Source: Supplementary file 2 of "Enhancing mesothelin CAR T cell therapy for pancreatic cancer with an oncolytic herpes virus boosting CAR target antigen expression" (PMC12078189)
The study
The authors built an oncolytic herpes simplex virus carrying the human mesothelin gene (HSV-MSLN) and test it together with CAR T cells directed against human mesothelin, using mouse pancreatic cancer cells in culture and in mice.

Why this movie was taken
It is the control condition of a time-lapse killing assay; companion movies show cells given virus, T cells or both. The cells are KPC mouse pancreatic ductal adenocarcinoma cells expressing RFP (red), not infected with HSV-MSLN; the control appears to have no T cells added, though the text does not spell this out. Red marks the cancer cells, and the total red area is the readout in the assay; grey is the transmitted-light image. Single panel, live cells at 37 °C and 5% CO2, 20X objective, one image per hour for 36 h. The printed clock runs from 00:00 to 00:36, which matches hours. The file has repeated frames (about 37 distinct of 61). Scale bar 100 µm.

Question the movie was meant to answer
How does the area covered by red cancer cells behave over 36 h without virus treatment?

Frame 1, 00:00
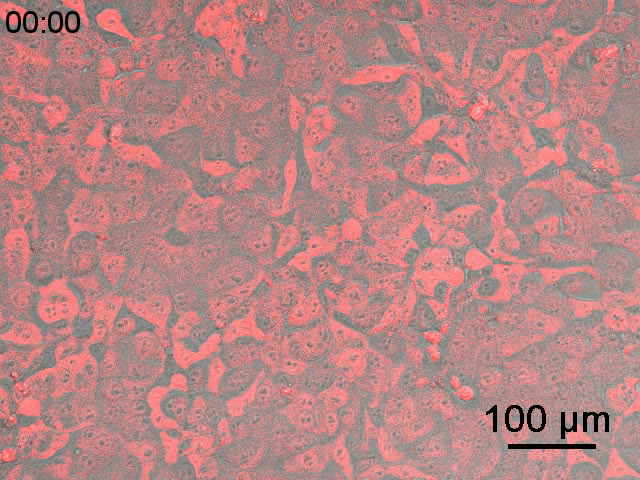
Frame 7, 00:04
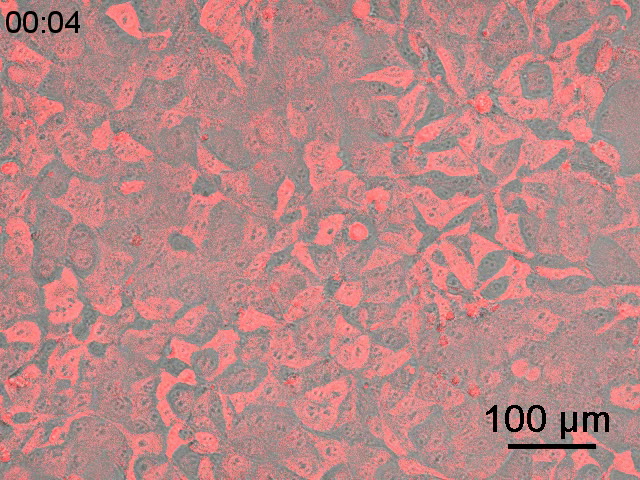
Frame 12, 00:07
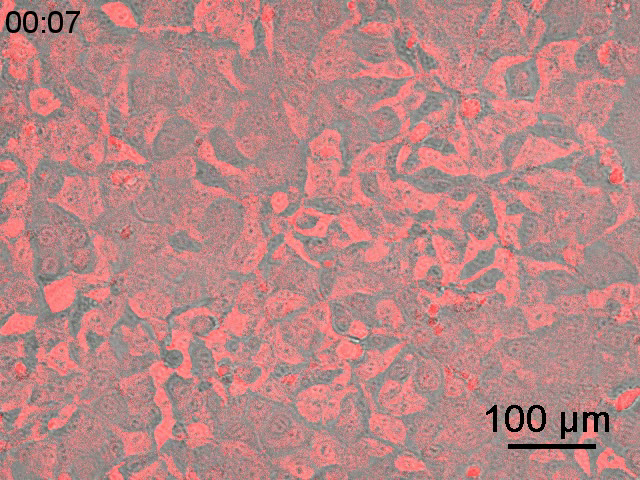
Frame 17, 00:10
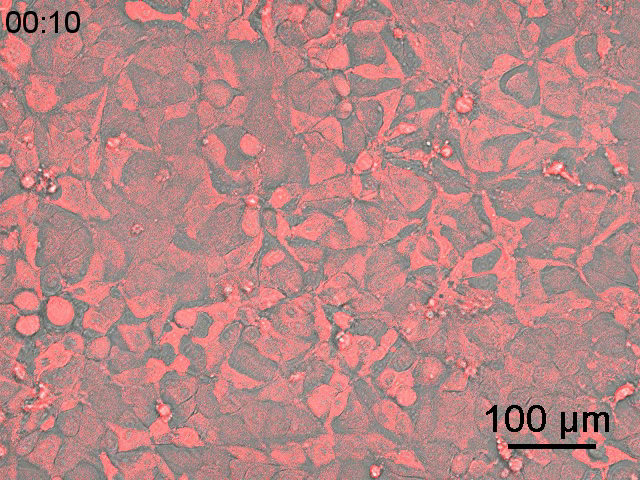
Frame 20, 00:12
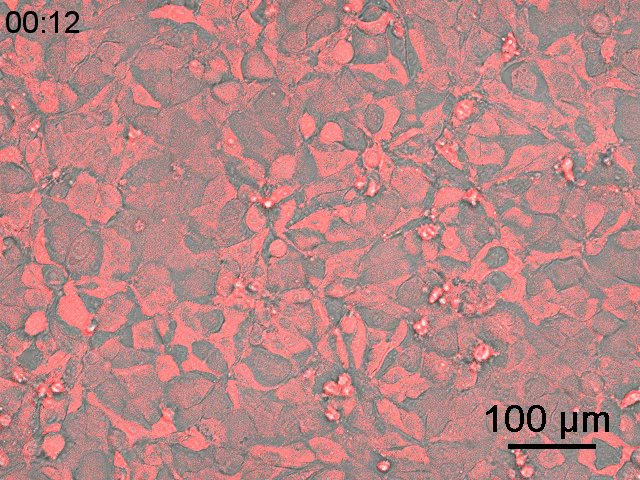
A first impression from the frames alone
One cell may be followable for the whole movie: it rounds for hours, re-spreads without a sister, then lives over 20 h undivided, large and vesiculated. Seen: an angular RFP-high cell sits here at 0–4 h. A smooth large sphere holds the same place at about 7–10 h and flattens by 11–12 h with no visible sister. From about 14 h to 36 h a large RFP-high cell stays at nearly the same place, with dark vesicles by 21–23 h and a transient large RFP-excluding area near 31–32 h. The notes treat the early sphere and the vesicle-containing cell separately; their matching position suggests one cell. Established: p53-deficient cells can leave a prolonged mitosis without cytokinesis and survive as large tetraploid cells. Inference: mitotic slippage followed by a long, vacuolated, non-dividing state. Temporary loss of adhesion in G1 or G2 is the main alternative, and hourly sampling leaves identity uncertain.

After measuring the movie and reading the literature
One large untreated cancer cell rounds without dividing
In the untreated control culture, one unusually large pancreatic cancer cell balls up for about three to four hours, flattens again as a single cell with no visible daughter, and stays undivided to the end of the movie; a failed cell division is the likeliest reason, but no DNA was imaged.

What could not be tested comes first: there is no DNA, spindle or cell-cycle marker, images are hourly, and the claim rests on one cell in one movie.

A large RFP-high cell at the left edge can be followed through all 37 hourly images after registration. The first reader's main suspicion, that the early sphere and the later large cell are one cell, is right. The cell is flat at 0-6 h with two or three clusters of dark dots that look like nucleoli. At 7 h it contracts and the dots disappear; at 8-10 h it is a smooth sphere about 30 um wide, the largest of 69 round-object tracks. At 11 h it re-spreads as one connected outline. Traced with a threshold adjusted each hour, its area goes from 1162-1415 px before rounding to 1067-1250 px at 17-22 h. An adjacent sphere visibly yields two products at 10-12 h, so a division there can be seen.

The second half of the claim fails. The 'vesicles' resemble the dots present before rounding, and the 'RFP-excluding area' at 31-32 h is an outside bay that closes around a separate object and is gone at 33 h. No special vacuolated, non-dividing state is shown; 25 h without division is unremarkable.

A failed mitosis in an already large cell is the likeliest cause (about 65%), by inference. Temporary detachment is the main rival (about 25%): a neighbour also rounds at 10-13 h and re-spreads with no visible sister. Constant red area around the cell turned out not to discriminate, because daughters would remain in the box. Similar events occur in 2 cells of the virus-only movie, which are infected; the uninfected T-cell movie is unreadable for outlines. Of 33 further-reviewed rounding candidates in the main movie, most have no readable fate, so no rate is given.

The source paper plots only total red area and attributes its rise to proliferation; its text does not mention mitosis or polyploidy and its supplement does not show the assay. The event is known: spontaneous slippage is described as rare in untreated cancer lines, endomitosis has been filmed with nuclear labels, and untreated sarcoma mitoses last up to 432 min. What remains is one unlabelled example in a line where my searches found no filmed case. One caution for the assay: red brightness also rises across the field, so thresholded red area need not track cell number alone.

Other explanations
1. Temporary loss of adhesion in interphase, about 25%. For: 1 adjacent RFP-high cell also rounds (10-13 h) and re-spreads without visible sister. Against: contraction starts before the 8-9 h focus change and with negligible drift; most surrounding cells stay flat; the other neighbour divides.
2. Hidden division (daughter dim, beneath, or refused), about 8%. For: hourly sampling, dense layer, red near saturation. Against: one outline regains its former area; daughters are visible in the adjacent division. The box test is neutral.
3. Identity swap, about 2%. Against: hourly registered crops.
4. Stage, focus or display artefact: these changes exist but would not make one sphere among flat neighbours.
5. Late hole as a true vacuole or engulfed cell: less likely than wrapping or overlap, since it is open to the outside for hours and leaves no inclusion at 33-36 h.

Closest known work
Nearest: PMC6721694 (opened). Untreated MGC-803 and MCF-7 controls: 99.3% and 98.2% of mitotic cells divide normally; slippage called spontaneous but rare; spontaneous cytokinesis failure 0.3-0.4%; polyploid products followed. Same: the event, in untreated cancer cells. Differs: human gastric and breast lines, many cells.
What is left as new: one example in a KPC mouse pancreatic line, without markers.
PMC9957731 (opened): endomitosis and karyokinesis without cytokinesis in giant cells of ovarian organoids, with H2B and membrane labels.
PMC13147676 (opened): spontaneous genome doubling in mouse embryonic fibroblasts; over 80% cytokinesis failure, under 10% slippage; about 30% of binucleate cells divide to mononuclear tetraploids.
PMC5369993 (opened): untreated sarcoma lines with diploid and tetraploid cells spend 16-432 min in mitosis, so 3-4 h is within a known range.
PMC5438690 (opened): spontaneous cytokinesis failure in spheroids.
PMC4562906 (abstract only): oncogenic Ras, failed mitosis and slippage in fibroblasts.

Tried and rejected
Identity swap: rejected. Dark vesicles as a late feature: rejected. Vacuole at 31-32 h: rejected for an outside bay. Constant red area as proof of no sister: dropped, it cannot discriminate. Fixed-threshold enlargement from a check: replaced by a per-hour threshold because the red display rises across the field. Long round-object tracks as slow mitoses: rejected, many are granular debris or dead cells. Rate of undivided rounding: not estimable (33 candidates reviewed). Candidates at y185 x60 (18 h) and y340 x474 (24 h) left ambiguous (that script stopped at its third sheet, redone).

